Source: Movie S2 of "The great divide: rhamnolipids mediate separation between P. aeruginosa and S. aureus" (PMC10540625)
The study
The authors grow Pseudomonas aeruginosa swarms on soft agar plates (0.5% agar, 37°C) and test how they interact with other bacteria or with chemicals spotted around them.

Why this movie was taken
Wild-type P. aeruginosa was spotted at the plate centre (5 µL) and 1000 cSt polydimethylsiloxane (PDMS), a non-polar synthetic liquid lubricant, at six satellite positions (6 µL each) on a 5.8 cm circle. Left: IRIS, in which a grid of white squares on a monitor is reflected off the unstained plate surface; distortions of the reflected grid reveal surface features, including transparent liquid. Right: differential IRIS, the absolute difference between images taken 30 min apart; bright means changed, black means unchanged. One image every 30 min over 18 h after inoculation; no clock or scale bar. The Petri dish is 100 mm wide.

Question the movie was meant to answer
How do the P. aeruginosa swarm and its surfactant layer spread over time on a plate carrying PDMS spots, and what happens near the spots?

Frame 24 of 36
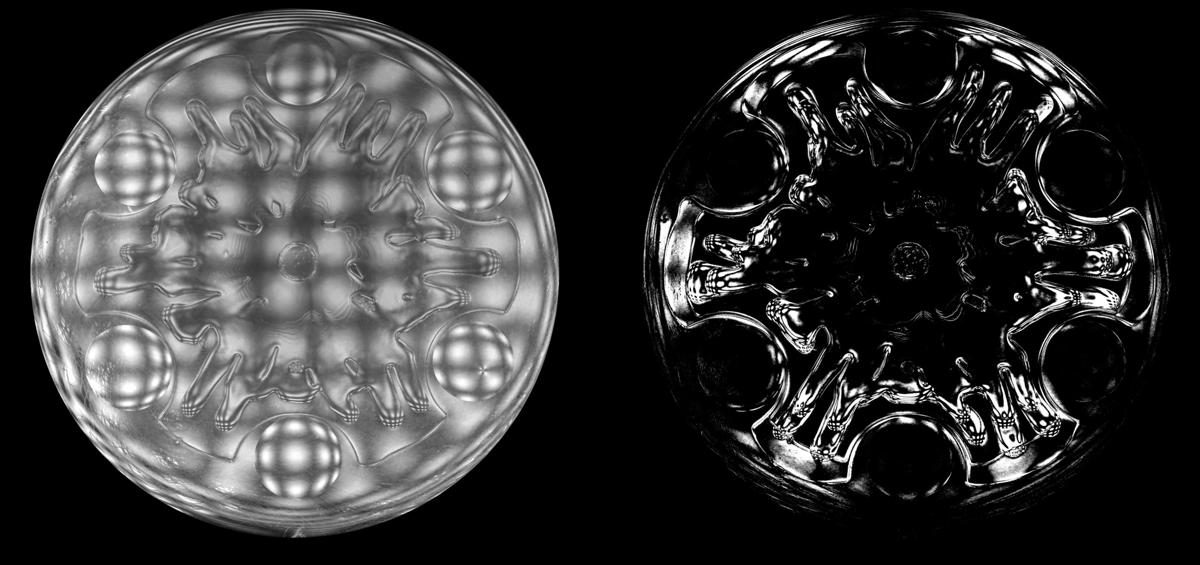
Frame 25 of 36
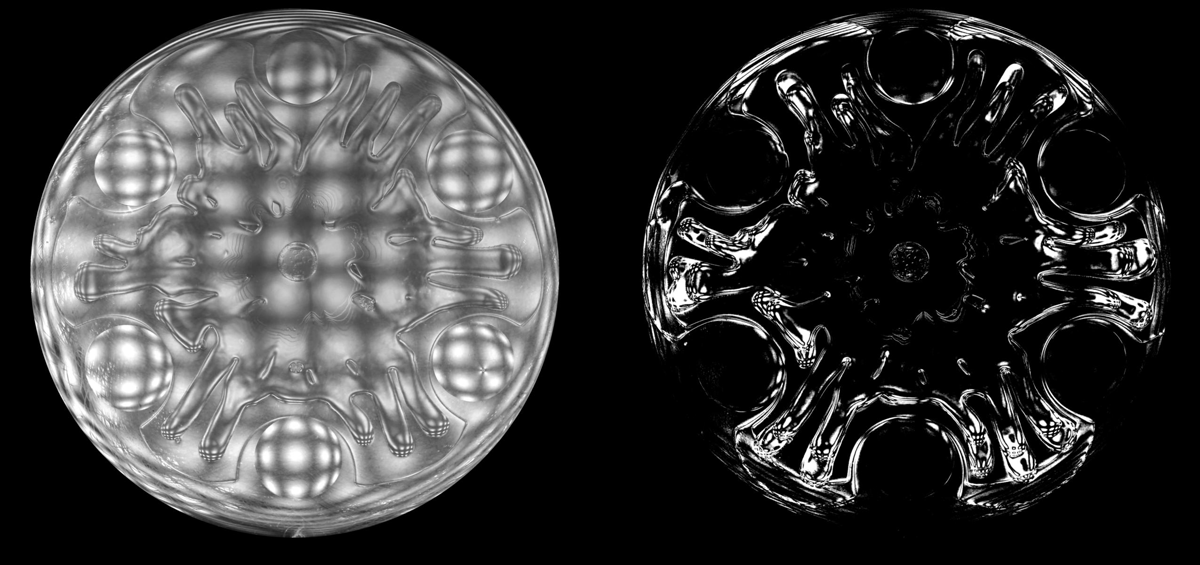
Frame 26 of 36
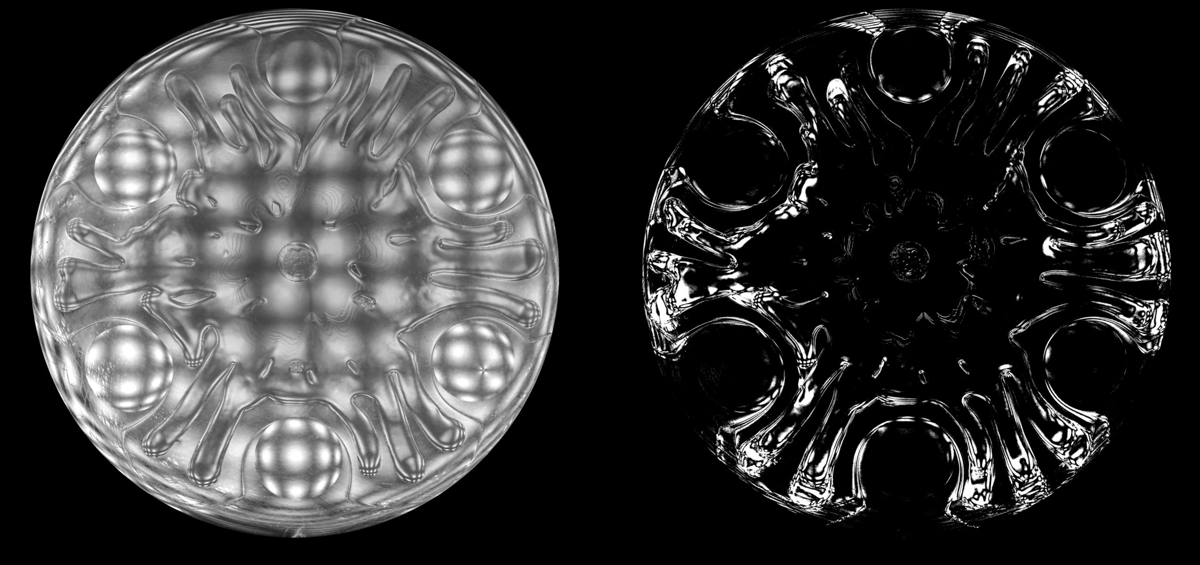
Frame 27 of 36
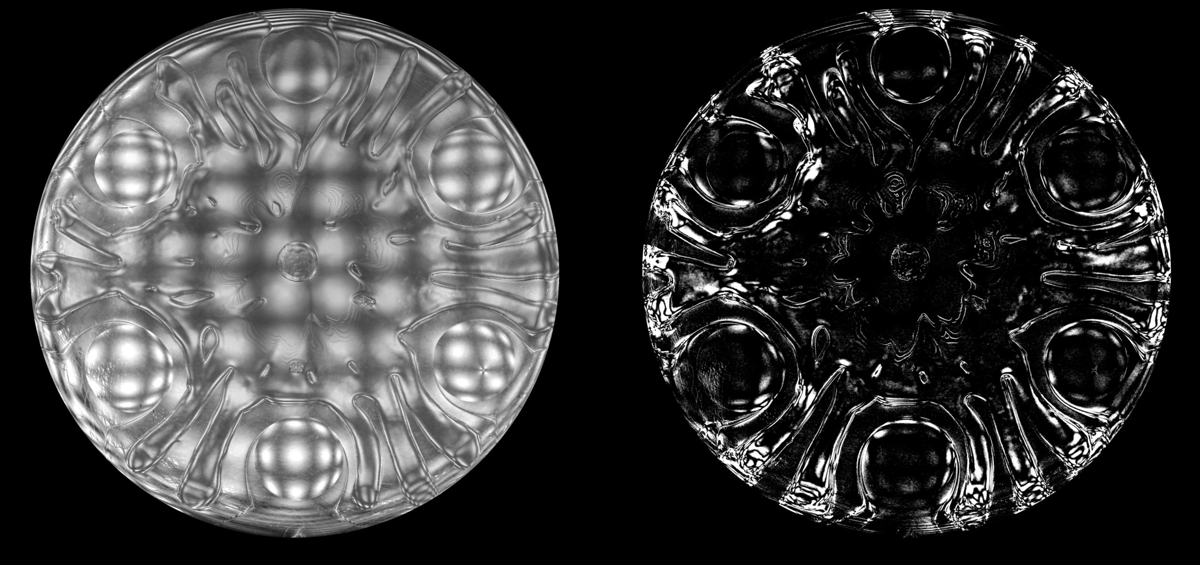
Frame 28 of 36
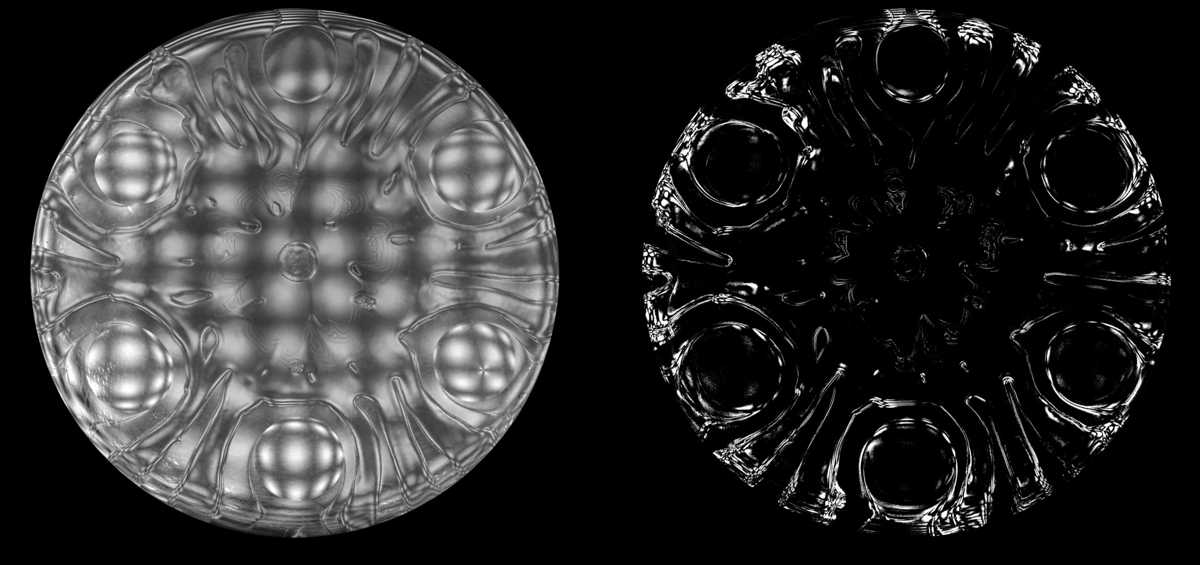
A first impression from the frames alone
A surfactant-wetted strip beside the oil stays closed to the cell-rich front for hours. Seen: the film closes up to the oil by about frames 24-27, yet the bacterial front stays an almost fixed arch about 2-3 mm away to the end, while other tendrils reach the wall. Wetting by surfactant is therefore not enough to bring the front in. Inferred causes are no remaining gradient, too thin a liquid layer, a residual oil skin under the film, or fluid diverted to the gap tendrils. IRIS does not identify cells, so sparse swimmers in the strip cannot be excluded.

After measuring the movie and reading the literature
Swarm stops short of oil despite wetted gap
At six of six oil drops on one plate a swarm's surfactant film reached the oil but its cell-rich edge stayed about 2-7 mm back for five hours; wet ground left unentered is also common between swarm fingers without oil.

When a P. aeruginosa swarm meets a PDMS drop, its clear surfactant film first bends around the oil. The first reader noticed that the film later closes onto the oil yet the cell-rich boundary stays back. That is there at six of six spots on this one plate. On the inner side the film meets the oil by frames 26-28. Over the next five hours the front advances only about 0.6-1.3 mm, leaving gaps of about 2.6 to 7 mm. Two neighbouring tips had been moving 10-11 mm/h. Drift was at most 0.5 px. The strip is neither uniform nor sealed: lobes curl behind the bottom drop to about 2 mm. At the bottom spot the oil rim itself retreats about 1.1 mm, so the gap holds near 3.3 mm while both edges creep.

Is oil needed to leave wet ground unentered? No: 11 of 11 notches between tendrils in S3, S4 and S6, on film-covered agar, moved at most 1 px in four hours (views), and S5 looks the same. But the check on the oil plate itself went partly the other way: three of five oil-free notches advanced 2-8 mm, mostly narrow gaps zipping shut, while two, including a broad rounded one, barely moved. So the oil fronts are not shown to be identical to ordinary margins, and an oil-side effect stays possible. No clean oil-free blunt front was found.

The order of events suggests how the arch arises. At the bottom spot several tips faced the drop at frames 22-23, slowed with the blocked film and fused into a smooth margin by frame 25, while neighbours ran past. Lost gradient, diverted fluid, thin film, residual oil and sensing are all untested; thickness, flow and cells were not measured. In S4, a tendril heading for a ΔrhlAB colony enters it after the film merges, so wetting permits entry without ensuring it.

The paper reports PDMS repulsion, shows clear zones (Fig 4D) and plots repulsion radius at 15 h (Fig S5B). Its IRIS stills stop while the film is still held off (Figs 5B, S6C), and it says film coupling is unlikely to be the only control. Tendrils avoiding neighbours and advancing in step with the film edge are known.

Verdict: a real but modest extension of reported repulsion. What remains new is the time order at the oil, on one plate. 'Wetting is not enough' is supported; no cause is.

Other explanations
1. Oil-specific barrier, such as a residual PDMS skin or altered agar (about 20%). For: the bottom drop narrows after film contact and could leave residue; 6 of 6 oil fronts advanced 1.3 mm or less, while 3 of 5 oil-free notches on the same plate advanced 2-8 mm. Against: gaps vary about 2.6 to 7 mm across equal 6 microlitre drops; no boundary is seen inside the strip after the film merges; 11 of 11 oil-free notches on other plates also stayed put. A transparent skin cannot be excluded.
2. Sensing of rhamnolipid or neighbouring tendrils as main cause (about 12%). For: the review in a check describes tendrils repelling neighbours and high rhamnolipid inhibiting sideways movement. Against: nothing direct; untestable here, and it overlaps with the best explanation.
3. Cells in the strip unseen by IRIS (about 5%). For: the method. Against: ambient-light Fig 4D shows clear zones around PDMS, on other plates.
4. General late arrest of the whole swarm (about 3%): against, wall lobes and same-plate notches still move at frames 28-36.
5. Drift, display or splice: not supported; drift at most 0.5 px, brightness jumps do not move edges.

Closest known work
PMC10540625 (source, opened): nearest. Same: PDMS repulsion and the end-point stand-off at 15 h. Different: it does not describe the wetted but unentered stage.
PMC10327653 (opened, passages): tendrils sit on a wider surfactant layer; tips and film edge advance in step (r = 0.99). No oil.
PMC10540860 (opened, passages): review; tendrils repel neighbours, and high rhamnolipid is proposed to stop sideways movement. So wet ground that tendrils avoid is known in kind.
Left as new: only the time order at the oil (film closes, front stays back 5 h, 6 of 6 spots, one plate).
PMC4613199, PMC4616241, PMC3110244, PMC12671094: seen in searches, not opened.

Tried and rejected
Equating the oil arch with any oil-free margin was narrowed after the same-plate check: 3 of 5 notches advanced 2-8 mm. The template tracker slides along smooth edges and under-read those notches on the main plate (about 13 px where gridded crops show 21 and 41; a check against), so its main-plate values are dropped. The tracker values for S3, S4 and S6 are kept (scores 0.67-0.96), and the views of checks agree. A frame-difference measure was dominated by brightness jumps and not used. The top-spot front has weak contrast, so its gap is uncertain. A uniform 2-3 mm strip was rejected.

